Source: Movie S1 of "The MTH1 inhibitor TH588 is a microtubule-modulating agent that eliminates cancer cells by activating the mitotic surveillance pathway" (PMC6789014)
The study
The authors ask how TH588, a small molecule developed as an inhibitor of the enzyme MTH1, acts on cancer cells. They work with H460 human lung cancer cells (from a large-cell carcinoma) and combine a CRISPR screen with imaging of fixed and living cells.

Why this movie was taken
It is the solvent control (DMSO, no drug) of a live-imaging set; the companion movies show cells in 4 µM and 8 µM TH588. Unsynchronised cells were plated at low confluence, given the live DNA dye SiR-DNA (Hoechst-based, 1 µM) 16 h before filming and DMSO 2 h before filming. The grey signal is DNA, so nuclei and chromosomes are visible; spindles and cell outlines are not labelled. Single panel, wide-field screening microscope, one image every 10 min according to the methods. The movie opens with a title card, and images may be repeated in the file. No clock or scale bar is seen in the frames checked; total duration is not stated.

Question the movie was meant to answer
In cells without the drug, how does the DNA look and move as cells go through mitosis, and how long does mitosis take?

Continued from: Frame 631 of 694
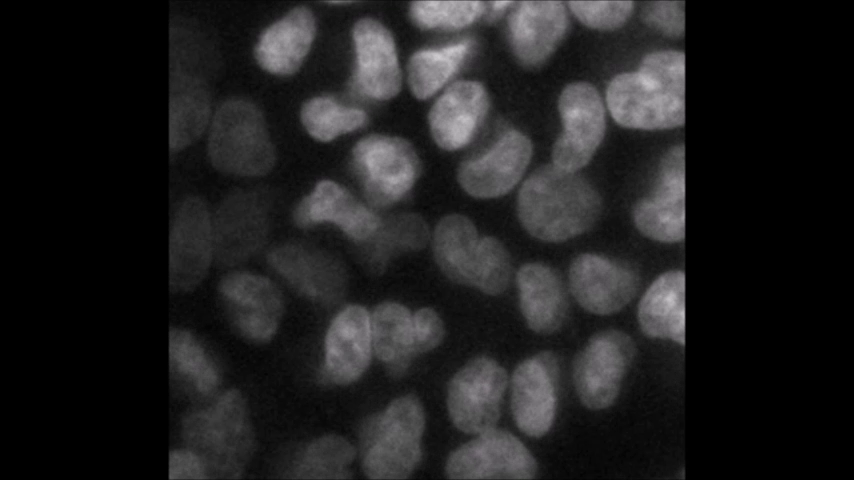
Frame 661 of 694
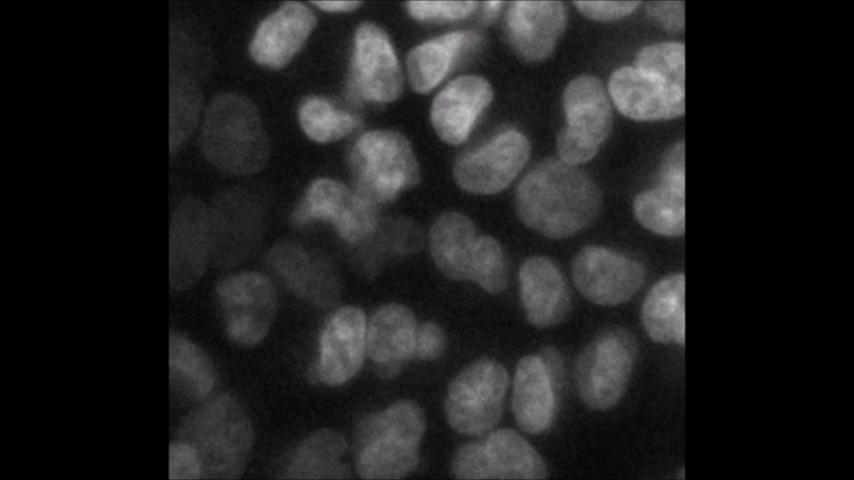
No H460 cell enters or completes mitosis in this interval, about 70 min at one image per 10 min. The lull has a simple lineage basis: the fourteen well-focused nuclei followed from the first image have each divided once, so most nuclei now in focus are their daughters, born between about 3 and 21 h ago, and none has divided again. The youngest are presumably in G1 with low CDK1-cyclin B. The large, round, finely grained nucleus right of centre might suggest G2, but it is a daughter of the earlier right-of-centre division, about 12 h old, which has widened and dimmed since; it neither coarsens nor forms threads.

Post-mitotic remodelling continues slowly. The left-hand inner daughter dims slightly and shows darker bands between its brighter patches, possibly nucleoli re-forming or envelope folds. In the daughter with the dark centre, that gap becomes less distinct, which slightly favours a closing chromosome-ring gap over a stable nucleolus, though rotation could do the same. The waisted nuclei persist, as does the small rounded body beside the lower pair, which began as the narrowed end of the third cell's elongated daughter, so it is a nuclear lobe by origin.

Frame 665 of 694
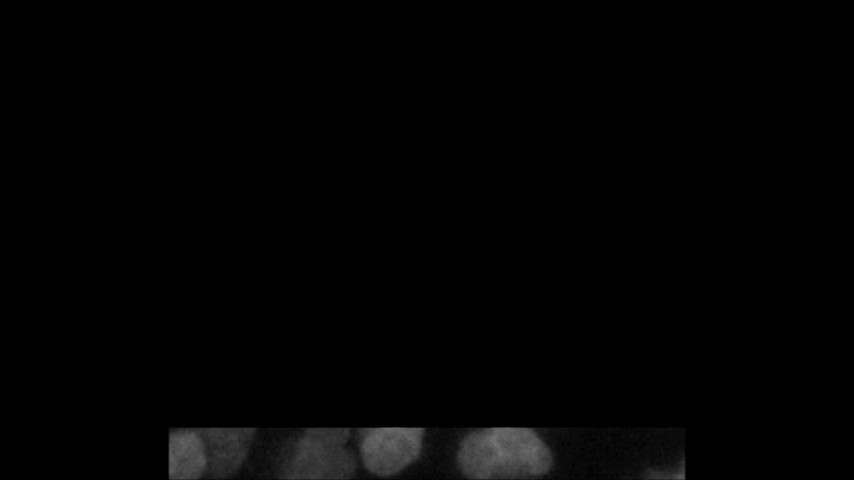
The H460 cells did not lose their DNA here. Most of the image is missing, cut along a straight line that crosses nuclei, so this is an incomplete image and says nothing about cell death or dye loss. The fate of the large round nucleus and of the waisted and lobed daughters therefore can't be judged from this frame.

In the remaining strip along the lower edge, the visible parts of the nuclei still have smooth outlines and diffuse, finely mottled chromatin, with no threads, plate or separating sets, so these few cells are most likely still in interphase. Their brightness is the same as ten minutes earlier, so neither dye loss nor a change in compaction is indicated. The strip is slightly offset as a whole, which brings the two central nuclei a little further into view without implying cell movement. It adds no new mitosis and no new timing to the control record.

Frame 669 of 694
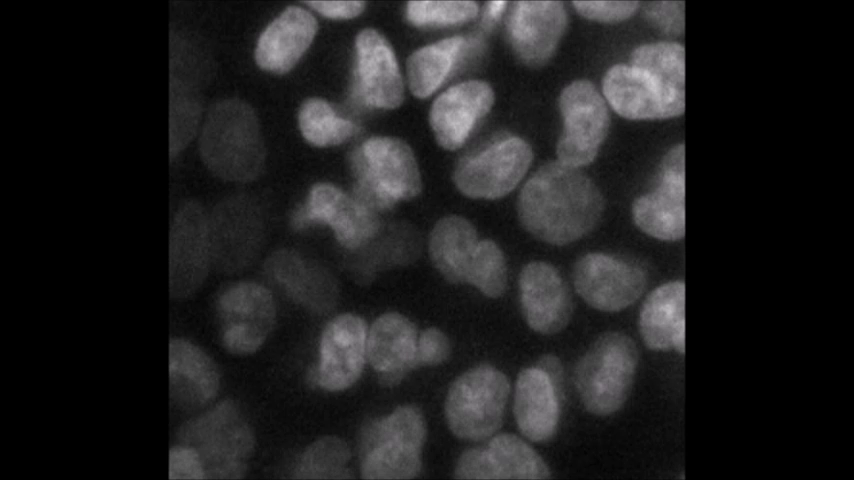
The H460 population is intact and still in interphase: with the whole field back, every nucleus that can be judged holds diffuse SiR-DNA-labelled chromatin inside a continuous outline, with no threads, plate or separating sets. This confirms that the blank area was a missing image rather than DNA loss, and the lull in mitosis continues.

The large round nucleus right of centre remains finely grained and fairly dim. Its DNA may be spread through a large nucleus or lie partly out of focus, but it still gives no sign that condensins have begun compacting it. Its size alone therefore doesn't show that the cell is about to divide.

The bent, waisted and lobed nuclei persist, as does the small rounded body touching one of the lower pair. Because that body formed by constriction of the daughter nucleus it still touches, it is better read as a lobe than as a missegregated chromosome. DNA staining can't show whether a thin neck still joins them. A narrow bright sliver at the top edge is too cut off to call mitotic.

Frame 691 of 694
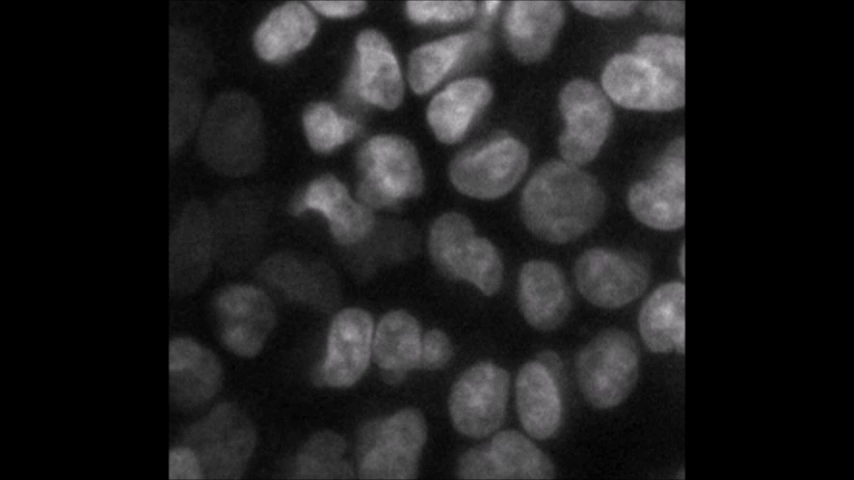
The H460 cells stay in interphase to the end of this record: over about 50 min at one image per 10 min, no nucleus that can be judged condenses its chromatin, loses its outline or separates sister sets. Most mitoses here took well under an hour, so even a quick one should have left visible condensed sets or daughters. The lull fits a field in which the well-focused founder cells have all divided once and their daughters, the oldest about 22 h old, have not yet divided again.

The large round nucleus keeps fine, diffuse chromatin, so CDK1–cyclin B has presumably not been switched on there. The bent and waisted nuclei, and the small lobe beside the lower pair, move only slightly, so these shapes are stable on this timescale.

Overall, in fifteen of the sixteen divisions that could be scored, the untreated cells went from envelope breakdown to anaphase in about 40–50 min, give or take 10. One took about two hours from first clumping but still divided, so a single delayed cell would not prove a TH588 effect.

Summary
H460 cells divide by compacting their chromosomes, dismantling the nuclear envelope, aligning the chromosomes on a plate, parting the sisters and rebuilding two nuclei. SiR-DNA reports these chromatin steps; CDK1, the spindle checkpoint, APC/C and separase are inferred from other work. Most cells were in interphase at frame 91. Scattered divisions followed from frame 117, and anaphases became frequent between about frames 425 and 593: at frame 435 one cell had just separated its sisters while others were aligning chromosomes. Two cells gathered their chromosomes into a clear ring before the plate. The last full division separated at frame 593, and no further mitosis appeared to frame 691. The fourteen well-focused nuclei followed from the start each divided once. The record holds about 140 distinct images, some 23 h at 10 min each. Envelope breakdown to anaphase took 40–50 min in fifteen of sixteen divisions; one cell took about two hours but still separated its chromosomes. Sister sets usually moved apart within one image interval, whereas decondensation took longer. The blank area at frame 665 was a missing image, not DNA loss.

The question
The movie answers the first part clearly: chromatin turns granular or thread-like, clumps, forms a plate, separates into two sets and decondenses. Frames 101–117, 203–225, 409–431 and 559–575 show this best. No lasting bridge was seen, although SiR-DNA caused many bridges in four other human cell lines (PMC10509460). It answers the timing well for the part that DNA reports: envelope breakdown to anaphase is about 40–50 min, with one outlier of about two hours (frames 421–473). The 10 min interval adds about 10 min of uncertainty, there is no clock, and some cells were cut by the image edge. Envelope re-formation and cytokinesis are unlabelled, so the full length of mitosis cannot be measured.

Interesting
First, the slow cell held a ragged plate for over an hour and a half before dividing, about 2.5 times its neighbours' time. Late kinetochore attachments are likely; dye stress is less so, since SiR-DNA did not lengthen mitosis in RPE1 or U2OS cells (PMC5962532). The delay is certain, its cause is not. In the companion 4 µM TH588 movie some plates persist for about four hours or more, well beyond this outlier. Imaging tagged kinetochores and MAD2 would test the cause.

Second, some daughters formed dumbbell, bent or lobed nuclei without TH588. The small body beside one late nucleus formed as a constricting lobe of that nucleus, and the small body seen early drifted freely like debris, so neither supports a missegregated chromosome. Uneven envelope assembly or crowding could explain the shapes; I am confident of the shapes but not the cause. Lamin labels with confocal stacks could distinguish them.

Third, mitoses clustered late in the record, then stopped. The founders had each divided once, and the oldest daughters passed about 22 h without dividing again. They may simply not be due, or crowding or SiR-DNA, which lowers mitotic entry at 1 µM in other cells (PMC5962532), may delay them. I am fairly confident of the lineage, not of the cause. FUCCI reporters, longer recordings and a range of dye doses and plating densities would test this.

